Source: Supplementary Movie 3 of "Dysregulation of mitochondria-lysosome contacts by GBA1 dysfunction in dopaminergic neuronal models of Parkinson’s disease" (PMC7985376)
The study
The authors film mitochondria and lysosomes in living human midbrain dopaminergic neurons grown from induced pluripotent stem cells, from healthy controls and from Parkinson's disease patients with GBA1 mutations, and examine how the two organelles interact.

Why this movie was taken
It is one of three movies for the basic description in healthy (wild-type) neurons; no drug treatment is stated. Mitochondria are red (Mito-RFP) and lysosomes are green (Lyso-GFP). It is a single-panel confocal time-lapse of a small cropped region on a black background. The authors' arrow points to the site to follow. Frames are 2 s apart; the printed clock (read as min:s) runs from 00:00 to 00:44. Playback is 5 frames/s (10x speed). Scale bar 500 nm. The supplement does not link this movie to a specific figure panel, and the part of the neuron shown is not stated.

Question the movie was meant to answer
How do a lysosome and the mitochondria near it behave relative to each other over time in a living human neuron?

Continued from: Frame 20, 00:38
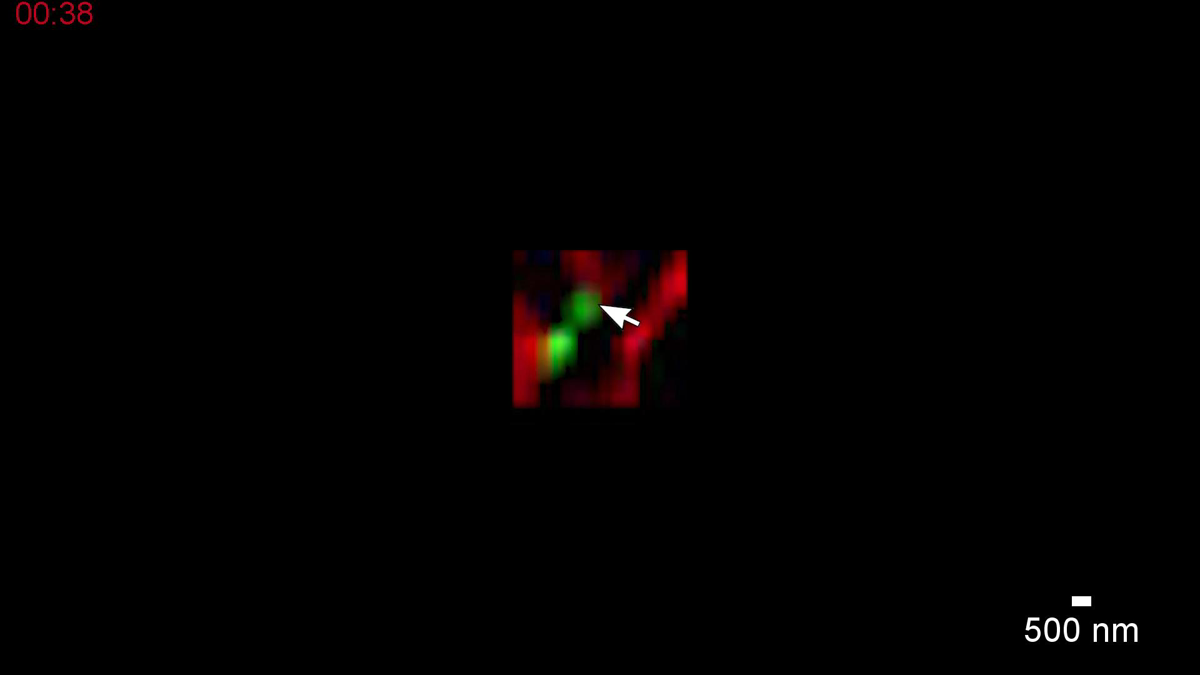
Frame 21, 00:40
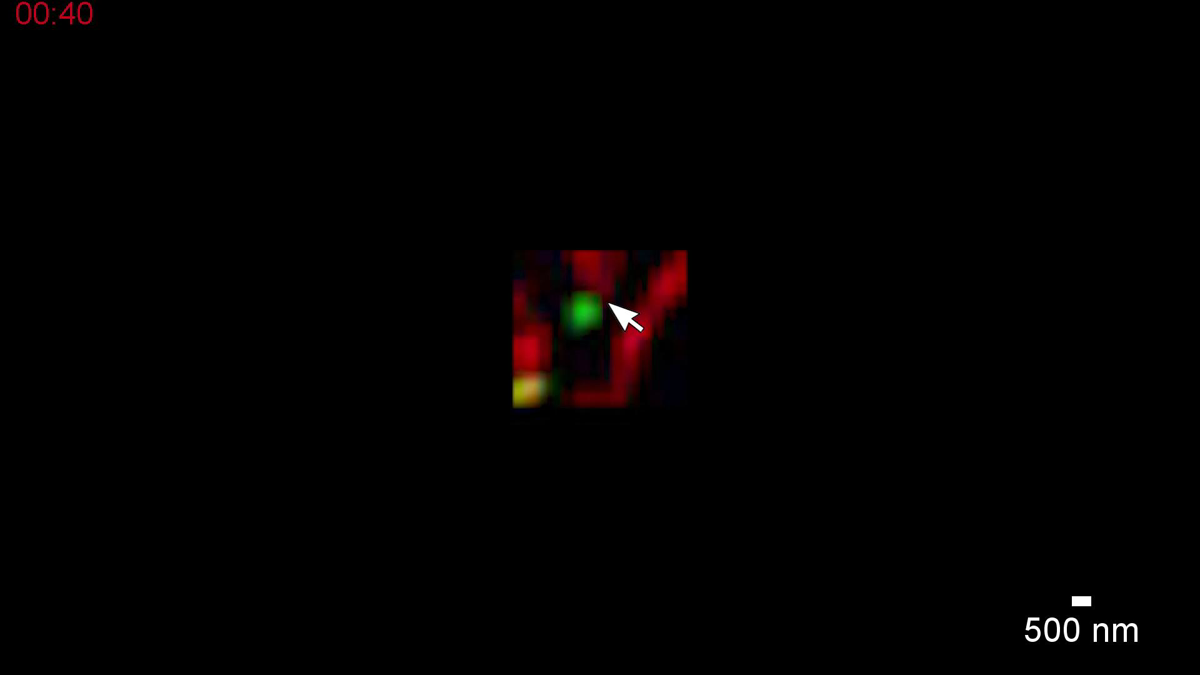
The first lysosome keeps its place against the upper mitochondria while its neighbour leaves, so apposition there now spans about 34 s. It settles back only about 0.1 µm, and its upper edge still abuts Mito-RFP signal with no clear gap, although the overlap is weaker. Two lysosomes in the same pocket behaving so differently makes general crowding a poorer explanation and favours local restraint of the first one, by a tether or by the cytoskeleton.

The brighter lysosome is probably the one now about 1.3 µm away, at the lower end of the mitochondria opposite the arrow. That implies about 0.65 µm/s, typical of a motor-driven run. The pair therefore most likely touched briefly and parted without fusing. The first is brighter now, but focus could explain this as well as any transfer of Lyso-GFP.

The departing lysosome's signal is almost wholly mixed with Mito-RFP, which could mean contact, stacking in depth or mitochondrial material inside it; one frame cannot decide.

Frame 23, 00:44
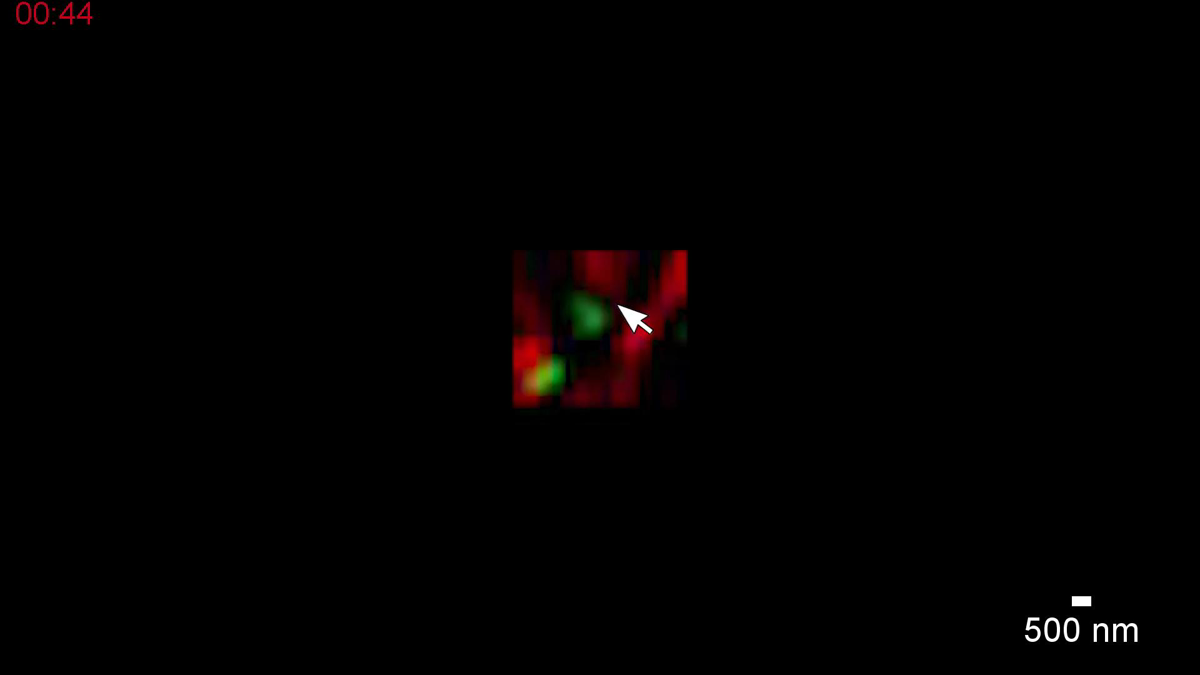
The first lysosome ends the movie drawing away from the upper mitochondria. At 00:42 the two still abut, about 36 s after apposition was first clear, but by 00:44 a dark gap of roughly 0.4 µm, about as wide as at 00:00, lies between them and the mixed Lyso-GFP and Mito-RFP signal is the weakest of the movie. The lysosome's sideways shift is shared with the neighbouring mitochondria, so it is not evidence of towing. Its retreat of about 0.1 µm is not shared. This could be the start of untethering, another fluctuation of the kind that reversed at 00:30 and 00:38, or partly focus, since the lysosome also dims; that dimming makes focus a better explanation for its brightening at 00:40 than transfer of Lyso-GFP. The authors' arrow still marks a contact here.

The brighter lysosome did not keep leaving: it creeps back about 0.6 µm over 4 s, far slower than its earlier run, while staying against the opposite mitochondrion. Its inner side is now free of Mito-RFP and mixing is confined to the mitochondrial side, which favours edge contact or stacking over ingested mitochondrial material.

Overall, this neuron shows a prolonged, fluctuating association, probably tethered, without evident engulfment. One mitochondrial strand was lost away from the visible contact, and fission there is unproven. Rab7 dependence and regulated untethering remain untested.

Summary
Lysosomes degrade and recycle material while mitochondria supply ATP and buffer calcium. In other cells, the two can dock without fusing through tethers that need GTP-bound Rab7, then separate when Fis1-recruited TBC1D15 drives GTP hydrolysis. In this healthy neuron, the lysosome at the arrow starts in a pocket among mitochondria (00:00), shifts slowly to those above it and abuts them by 00:06. It then stays with them for about 36 s, to 00:42, while sliding, turning, stretching and rounding up. Its overlap with Mito-RFP weakens at 00:16–00:18, is greatest at 00:24–00:26, is nearly lost at 00:28, shrinks again at 00:36 and recovers at 00:38, as a flexible tether would allow. At 00:44 a dark gap of about 0.4 µm opens. A mitochondrial strand joining the upper mitochondria to those opposite the arrow disappears between 00:10 and 00:12, away from the visible contact. Other Lyso-GFP bodies come and go: one appears nearby at 00:24–00:26, and a brighter one touches or nearly touches the first at 00:38, then lies against the opposite mitochondria through 00:44. The first lysosome remains distinct, with no evident engulfment of a mitochondrion.

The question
The movie answers this partly. A lysosome can remain beside mitochondria for tens of seconds while moving and changing shape, without fusing with them. The approach between 00:00 and 00:06, the closest apposition at 00:24–00:26, the loosening and recovery at 00:28–00:32 and 00:36–00:38, and the gap at 00:44 show this best. A stay this long exceeds the 10 s, within 0.1 µm, used to define a contact in other cells (PMC9437119), and is of the same order as the reported average of about 60 s (PMC11772484), so a tether is probable. It is not proven: light microscopy cannot resolve the membrane gap, focus varies, and confinement could hold the lysosome. The authors' arrow marks a contact from the first frame to the last, although the gaps at 00:00 and 00:44 are the widest. The true onset is therefore uncertain, and the movie ends before showing whether the final gap is lasting release.

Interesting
First, neighbouring lysosomes differ in mobility: the first stays while others seem to travel at 0.4–0.65 µm/s. Mitochondrial contact may anchor a lysosome against its motors. Confidence is moderate, because identities are uncertain between frames and some bodies are cut by the field edge. Faster three-dimensional tracking with Rab7 or TBC1D15 perturbation would test it.

Second, two lysosomes meet at 00:38 and are apart by 00:40 without visible fusion. In HeLa cells, tethered lysosomes stay together for about a minute and usually part without fusing (PMC9437119), so this briefer meeting may be a chance passing, or a kiss-and-run exchange of contents. Confidence is moderate for the encounter and low for exchange, which photoactivating a lumenal dye in one lysosome would test.

Third, the Mito-RFP strand between the upper and opposite mitochondria fades almost to background between 00:10 and 00:12 and never returns, while the strand on the arrow's side stays continuous. It may have divided or retracted, or moved out of focus. Confidence is high that its signal is lost and low that it divided; the tracked lysosome's visible contact lies elsewhere, so nothing shows that it marked the site. Volume imaging with Drp1 labelled would test fission, and matrix photoactivation would show whether the two sides are still connected.

